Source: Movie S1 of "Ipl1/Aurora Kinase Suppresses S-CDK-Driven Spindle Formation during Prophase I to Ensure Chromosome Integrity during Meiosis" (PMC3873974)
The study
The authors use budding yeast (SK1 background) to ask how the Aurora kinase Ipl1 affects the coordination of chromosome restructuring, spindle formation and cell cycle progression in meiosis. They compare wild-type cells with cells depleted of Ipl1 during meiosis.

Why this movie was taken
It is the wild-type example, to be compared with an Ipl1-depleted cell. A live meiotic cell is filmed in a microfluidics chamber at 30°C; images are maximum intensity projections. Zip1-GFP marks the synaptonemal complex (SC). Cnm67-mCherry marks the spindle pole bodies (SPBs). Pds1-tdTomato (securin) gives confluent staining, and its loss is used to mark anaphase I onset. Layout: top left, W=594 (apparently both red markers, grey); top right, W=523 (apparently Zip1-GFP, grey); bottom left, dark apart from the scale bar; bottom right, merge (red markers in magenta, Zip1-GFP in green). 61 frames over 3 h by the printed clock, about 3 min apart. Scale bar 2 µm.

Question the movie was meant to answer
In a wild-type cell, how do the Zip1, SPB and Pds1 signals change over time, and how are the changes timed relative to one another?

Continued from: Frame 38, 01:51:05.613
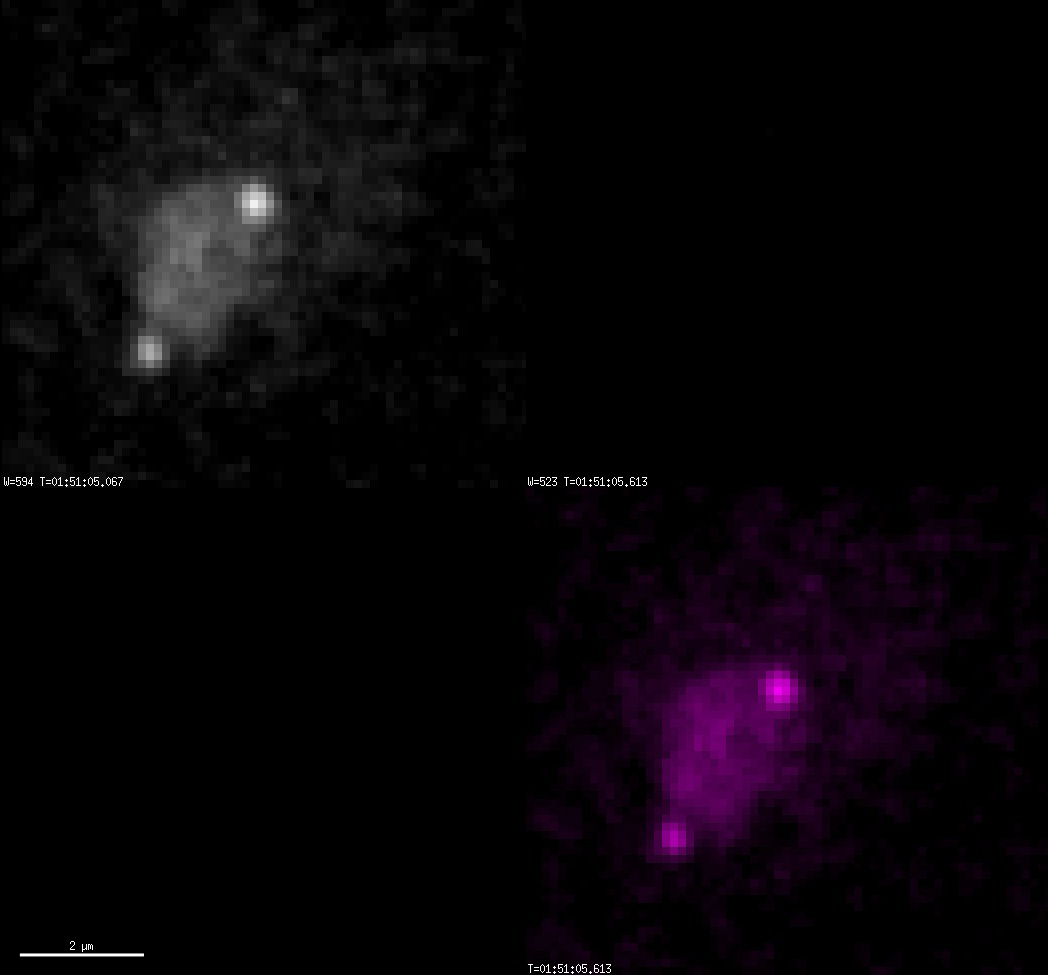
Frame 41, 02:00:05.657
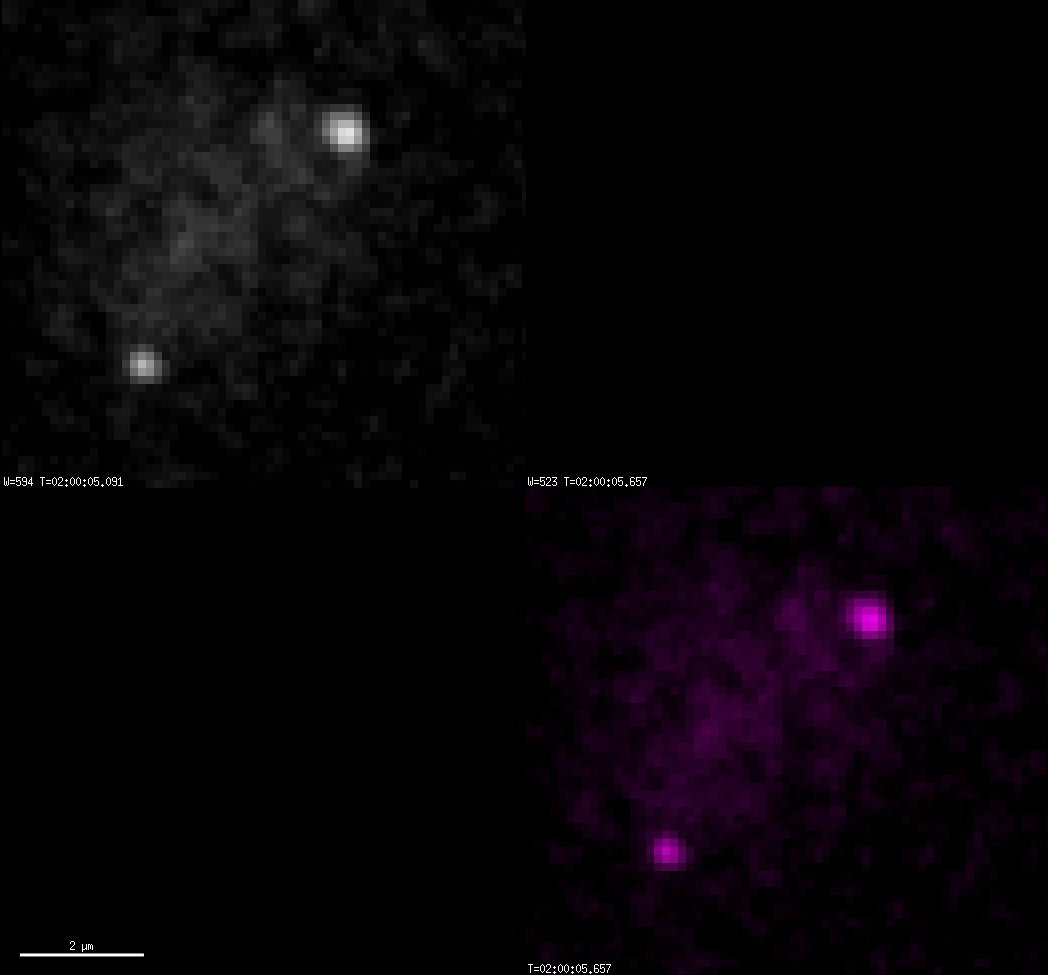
The cell has entered anaphase I: securin has been lost and the meiosis I spindle is elongating quickly. Pds1 still outlines the nucleus at 114 min but is already about a quarter to a third below its metaphase level, supporting the hint at 111 min. By 117 min it is dimmer still and patchier, while the SPBs have crept only from 3.0 to 3.2 µm apart. By 120 min just a weak haze remains, and the SPBs have jumped to about 5 µm. The Cnm67 foci stay bright throughout, and nuclear Pds1 had held steady for over an hour, so display scaling, defocus and bleaching cannot explain the fading; the haze may be residual Pds1 or background.

APC/C-Cdc20 has probably destroyed most Pds1, freeing separase to cleave Rec8 cohesin on the arms. With homologues no longer resisting, microtubule sliding can drive the poles apart, by at least 0.6 µm/min on average, along nearly the same axis as in metaphase. Chromosomes are unlabelled, so their separation is inferred.

Securin decline is thus seen about 3–6 min before the fast elongation, and begins 72–75 min after SPB separation.

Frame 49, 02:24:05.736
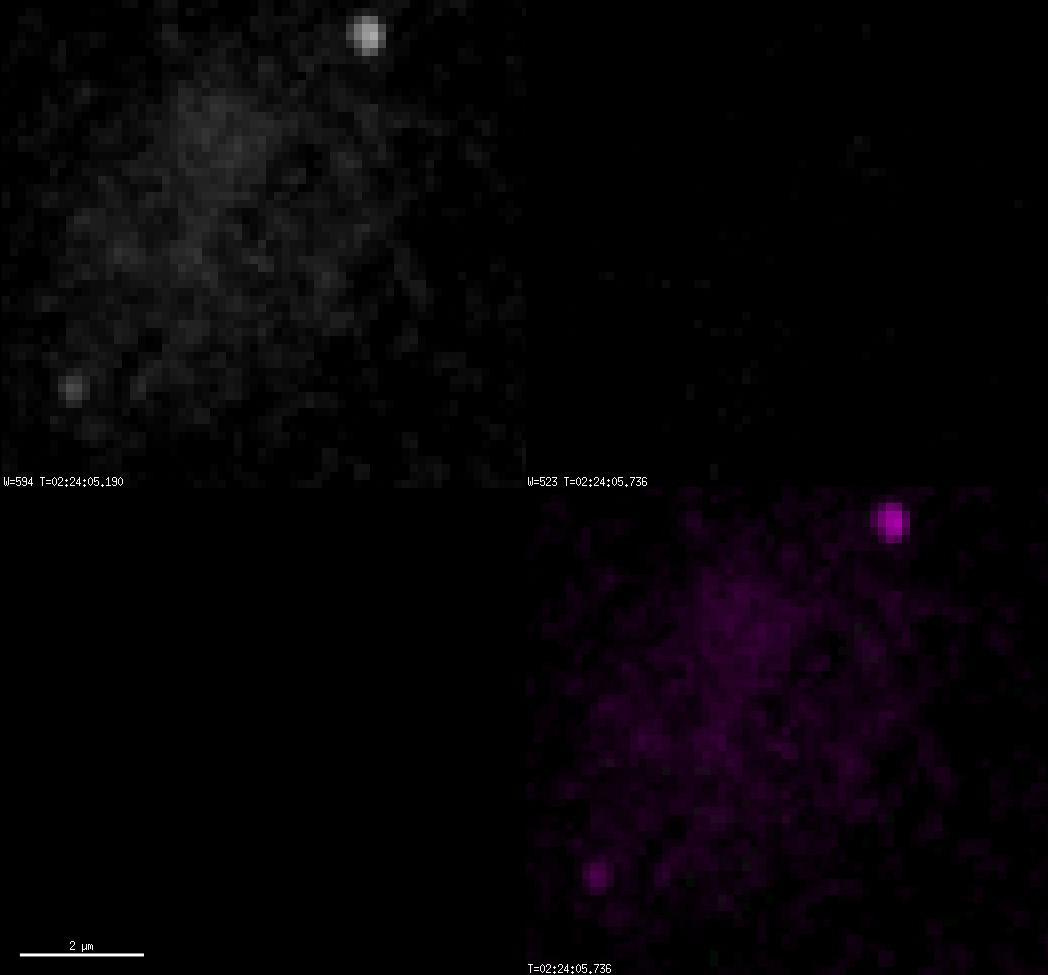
The cell has completed anaphase I elongation, and its spindle has now stopped lengthening. The SPBs move from about 5.0 µm apart at 120 min to 6.1 µm at 123 min, then more slowly to about 8 µm at 132–135 min, near opposite ends of the cell. This fits antiparallel microtubule sliding that slows as overlap runs out or the poles meet the cell boundary. The small retreat to about 7.5 µm by 144 min could be tilt, or poles relaxing as the unlabelled spindle disassembles.

Securin has not visibly returned: the red haze spreads across most of the cell without forming nuclei at the two poles, so it now looks mostly cytoplasmic background. In other work, Pds1 reaccumulates before meiosis II.

Each pole remains a single focus, so no SPB pairs or meiosis II spindles are resolvable yet. One SPB is much dimmer by 144 min, through depth, bleaching or possibly Cnm67 loss. The scattered Zip1 specks are noise-like, with no SC re-forming.

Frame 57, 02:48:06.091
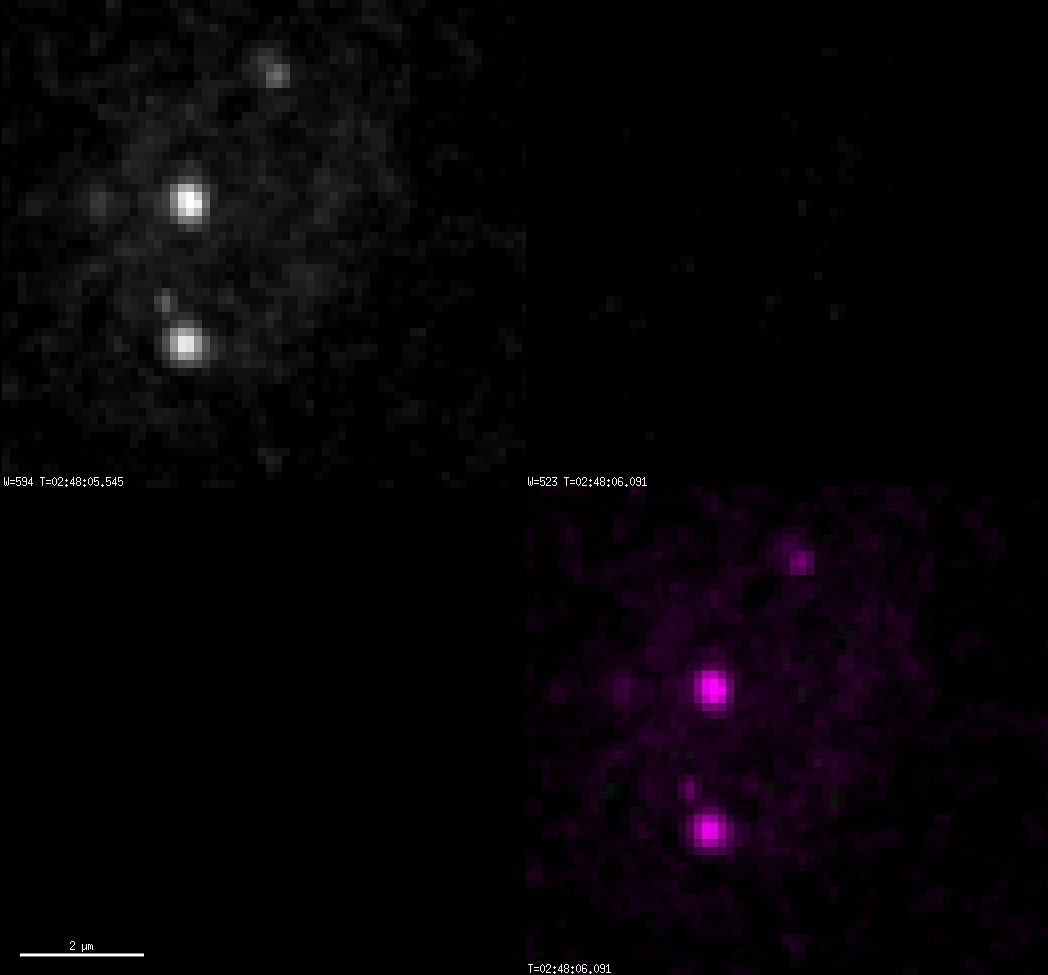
The cell has moved from meiosis I into meiosis II: both SPBs have duplicated and the daughters are separating, so two new spindles are probably forming. At 153 min each pole is still one focus. One pole resolves into a pair at 156 min, the other by 159 min, about 40 min after securin loss. The first pair widens from about 0.6 to 2.5 µm; the second stays within about 1 µm, lagging or tilted.

The pairs also approach each other, their midpoints going from about 6 µm apart at 159 min to 3 µm at 168 min. The anaphase I spindle has probably disassembled, letting the lobes of the still undivided nucleus relax together.

Each pair has a bright and a dim member, perhaps an older SPB and a newer one with less mature Cnm67-mCherry. The pole that dimmed at 144 min vanished at 147 min but was bright by 153 min, so depth explains it, not bleaching or Cnm67 loss. Pds1 shows no clear nuclear return, so metaphase II cannot be staged from it.

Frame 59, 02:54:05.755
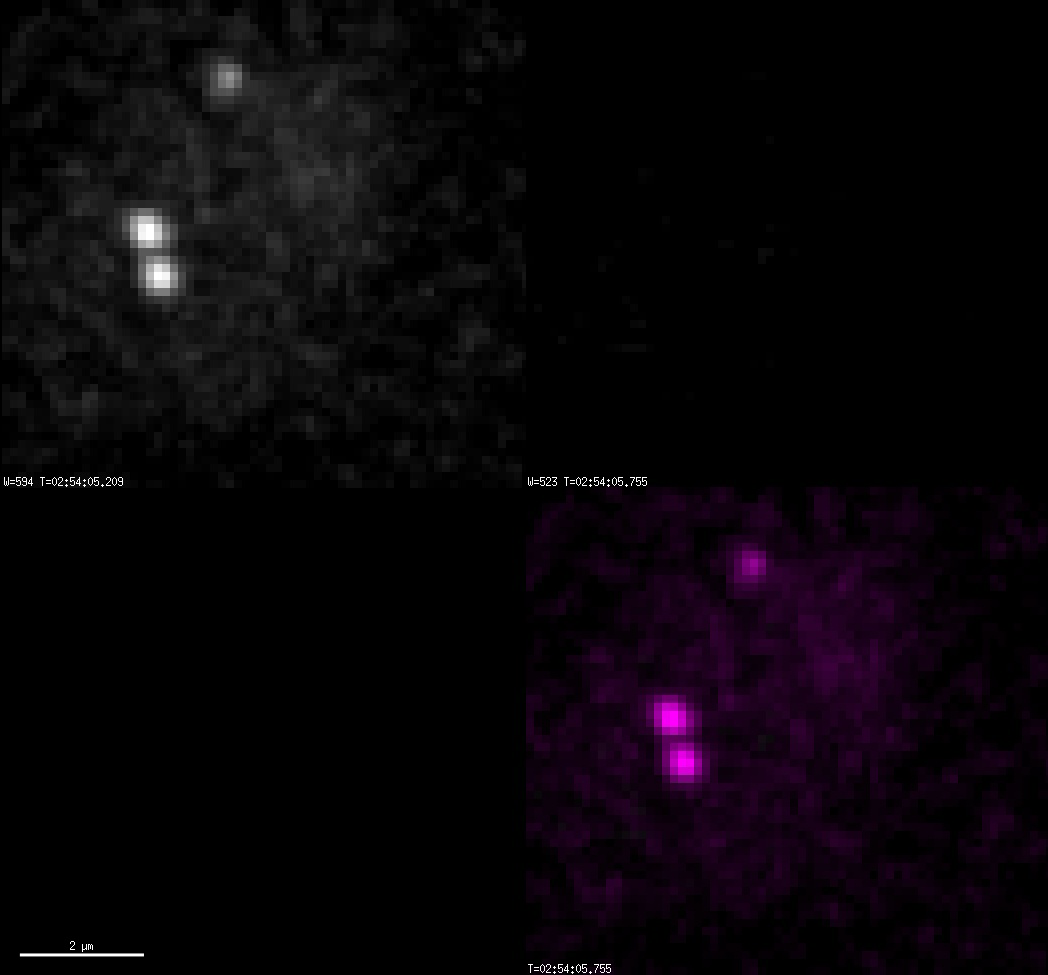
The cell appears to be in meiosis II with at least one spindle nearly holding its length, while its two spindles have come still closer together. The first SPB pair goes only from 2.5 to 2.8 µm apart between 168 and 174 min, so its earlier fast widening has levelled off. That fits a metaphase II-like balance between outward sliding and sister kinetochores held by centromeric cohesin, though neither is labelled.

The bright SPB of each pair draws toward the other, from 2.3 to 1.2 and then 0.8 µm. Since they came from different pairs, this is probably the two spindles shifting within the undivided nucleus, or overlapping in projection, rather than one spindle shortening. The second pair's faint partner is no longer resolved at 171 and 174 min. It may overlap its bright sibling or lie out of depth, so that spindle's length cannot be judged.

A weak diffuse patch lies beside the first pair at 174 min. Patches about as bright lay mid-cell, far from both poles, in late anaphase I, so it is no evidence that Pds1 has returned, and anaphase II is not evident.

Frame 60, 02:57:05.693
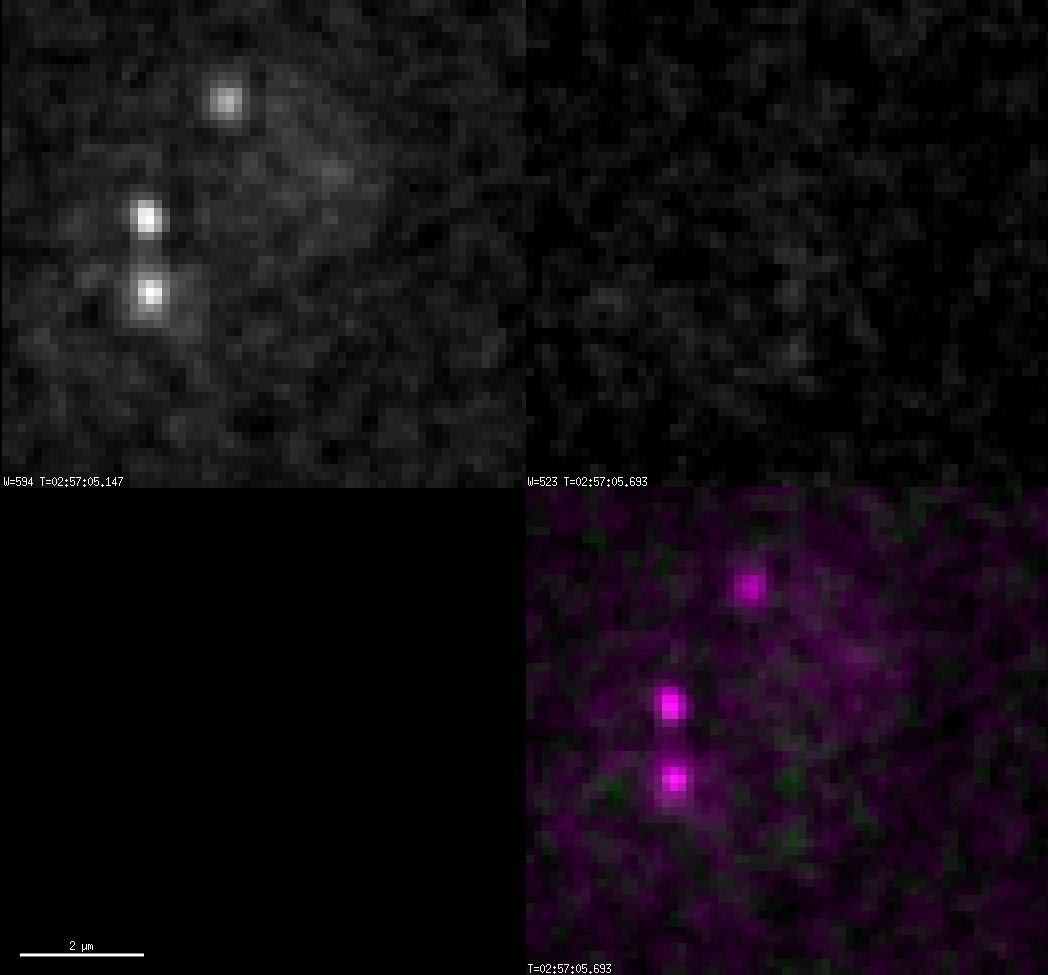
The cell remains in meiosis II, with no sign of anaphase II elongation. The first SPB pair shortens, from about 2.8 to 2.3 µm apart. Spindle tilt in projection probably explains this better than collapse, since both of its poles stay sharp. The bright SPBs of the two pairs move apart again, from about 0.8 to 1.2 µm, so their approach was not sustained. That fits two spindles jostling within a shared nucleus.

The second pair's faint partner is still not clearly resolved. Its bright SPB now has a broader, lopsided halo, which may be the partner nearly overlapping it or lying out of focus, so this spindle's length remains unknown.

The diffuse patch beside the first pair persists but is no stronger than the off-pole haze of late anaphase I. It also lies mostly to one side of the spindle axis, so it is more likely background than returning nuclear Pds1, though a low level cannot be excluded. With the display raised to noise, Zip1 still forms no organised nuclear structure.

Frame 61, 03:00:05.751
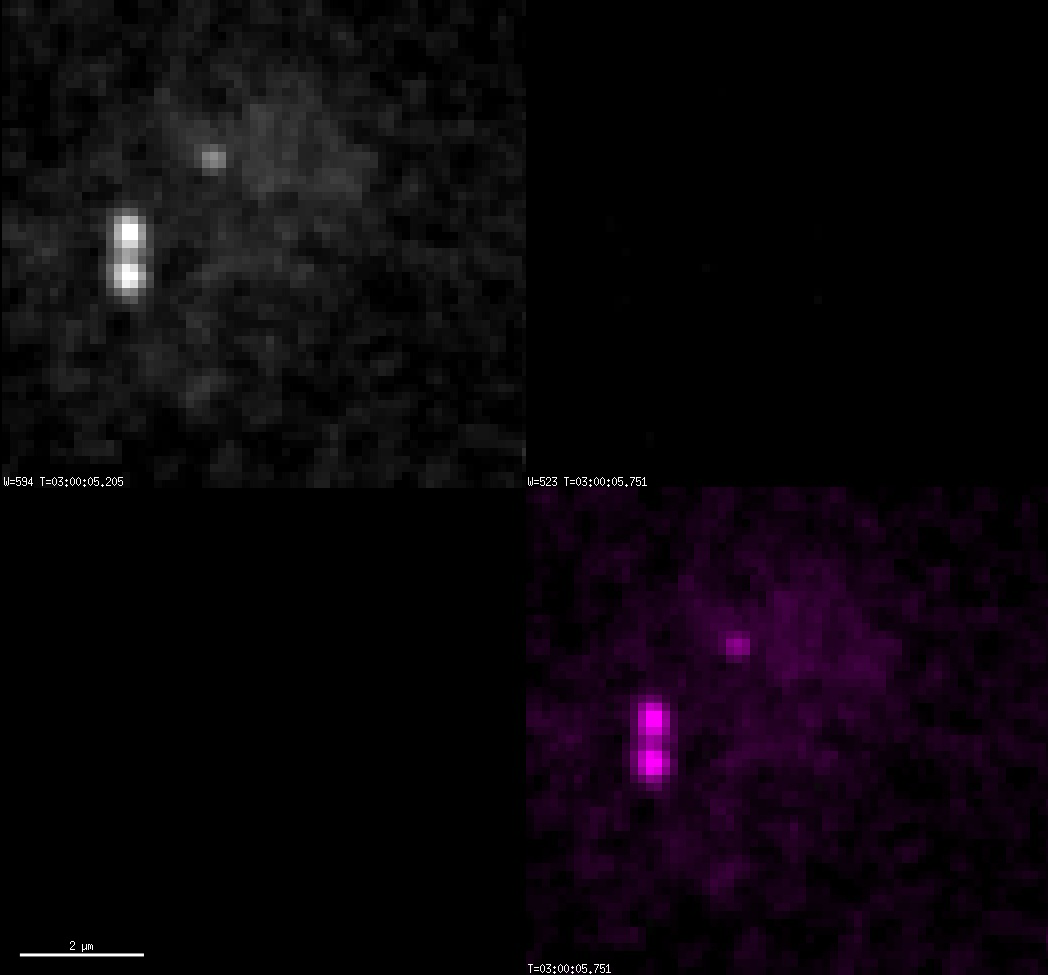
The cell ends the movie still in meiosis II, with no anaphase II elongation. The first SPB pair has shortened again, from about 2.3 to 1.8 µm. Its outer SPB has also dimmed while the two bright ones stay sharp, so the spindle is probably tilting out of the projection plane. Real shortening cannot be excluded. The bright SPBs from the two pairs return to about 0.7 µm apart, so their spacing is fluctuating. The second pair's faint partner remains unresolved, and tracking which SPB belongs to which spindle is now uncertain.

The diffuse patch beside the outer SPB persists, roughly 3 by 2 µm. It is only about as strong as the haze seen mid-cell in late anaphase I, well under half the metaphase I nuclear signal, and it does not span the poles. Pds1 return therefore remains unproven, and metaphase II cannot be staged from it.

In this wild-type cell, loss of SC strands by 27 min and of most Zip1 soon after preceded SPB separation at 39 min. Securin began to fall by 114 min, before fast anaphase I elongation at 120 min, and meiosis II SPB pairs were resolved by 156–159 min.

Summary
Meiosis must dismantle synapsis, build a spindle and release cohesion in order. In this cell, Zip1 showed assembled SCs through 18 min while the prophase nucleus moved and deformed. Zip1 dimmed at 21–24 min and had lost its strands by 27 min, when a smooth nuclear haze still remained. That haze was almost gone at 30 min and not distinguishable from background by 36 min. The SPBs stayed one focus until 36 min and were resolved as two at 39 min, implying that spindle assembly had begun. Nuclear red signal, probably low Pds1, rose modestly around 21 min and was convincingly securin by 30 min, so separase was probably inhibited throughout this transition.

The SPBs stayed 1.0–1.5 µm apart until 54 min, then reached about 2.9 µm by 78 min and broadly held a metaphase I-like length. Pds1 had clearly begun to fall by 114 min. By 120 min little was left and the SPBs were 5 µm apart, reaching about 8 µm by 132–135 min. Known biology links these steps: APC/C destroys Pds1, freeing separase to cleave arm cohesin. SPB pairs were resolved at 156–159 min, marking meiosis II, and no anaphase II was seen by 180 min.

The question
The movie answers this clearly for the main meiosis I order in one cell, to within about 3–6 min. SC strands go first (21–27 min), most Zip1 follows (after 27 and probably by 30 min), SPBs separate 9–12 min after strand loss (between 36 and 39 min), and Pds1 decline begins 72–75 min after separation. Pds1 loss starts between 111 and 114 min, before the fast elongation seen at 120 min.

It answers only partly when Pds1 first accumulates, because early nuclear signal is weak and the black level varies. Pds1 in meiosis II cannot be judged: the late haze is no stronger than haze already present in anaphase I. Spindles and chromosomes are inferred. In the companion Ipl1-depleted cell, two Cnm67 foci already lie on opposite sides of the nucleus at 3 min while Zip1 is still bright and strand-like, the reverse of the order here. That fits Ipl1 normally keeping SPB separation behind SC disassembly, but typical timing needs more cells.

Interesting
1. The pachytene nucleus changes shape within 3 min, and the Cnm67 focus shifts by up to 2.4 µm. Telomere-led pulling may turn the whole nucleus. The movement is clear; its cause is only probable. Faster imaging with latrunculin or *csm4Δ* would test it.

2. The spindle stays short for about 15 min, then lengthens slowly before anaphase. This could reflect attachments maturing from unstable to bioriented. I am moderately sure of the lengthening, since projection hides tilt, but unsure of the cause. 3D imaging with tubulin and labelled homologous centromeres would test it.

3. After anaphase I the poles return toward each other, and by 180 min two bright SPBs lie 0.7 µm apart with a dimmer one nearby. The bright ones may be older SPBs from opposite poles in a shared nucleus. The convergence is fairly certain; SPB age and pairing are speculative. Photoconvertible Cnm67 plus nuclear-envelope and tubulin markers would test this.

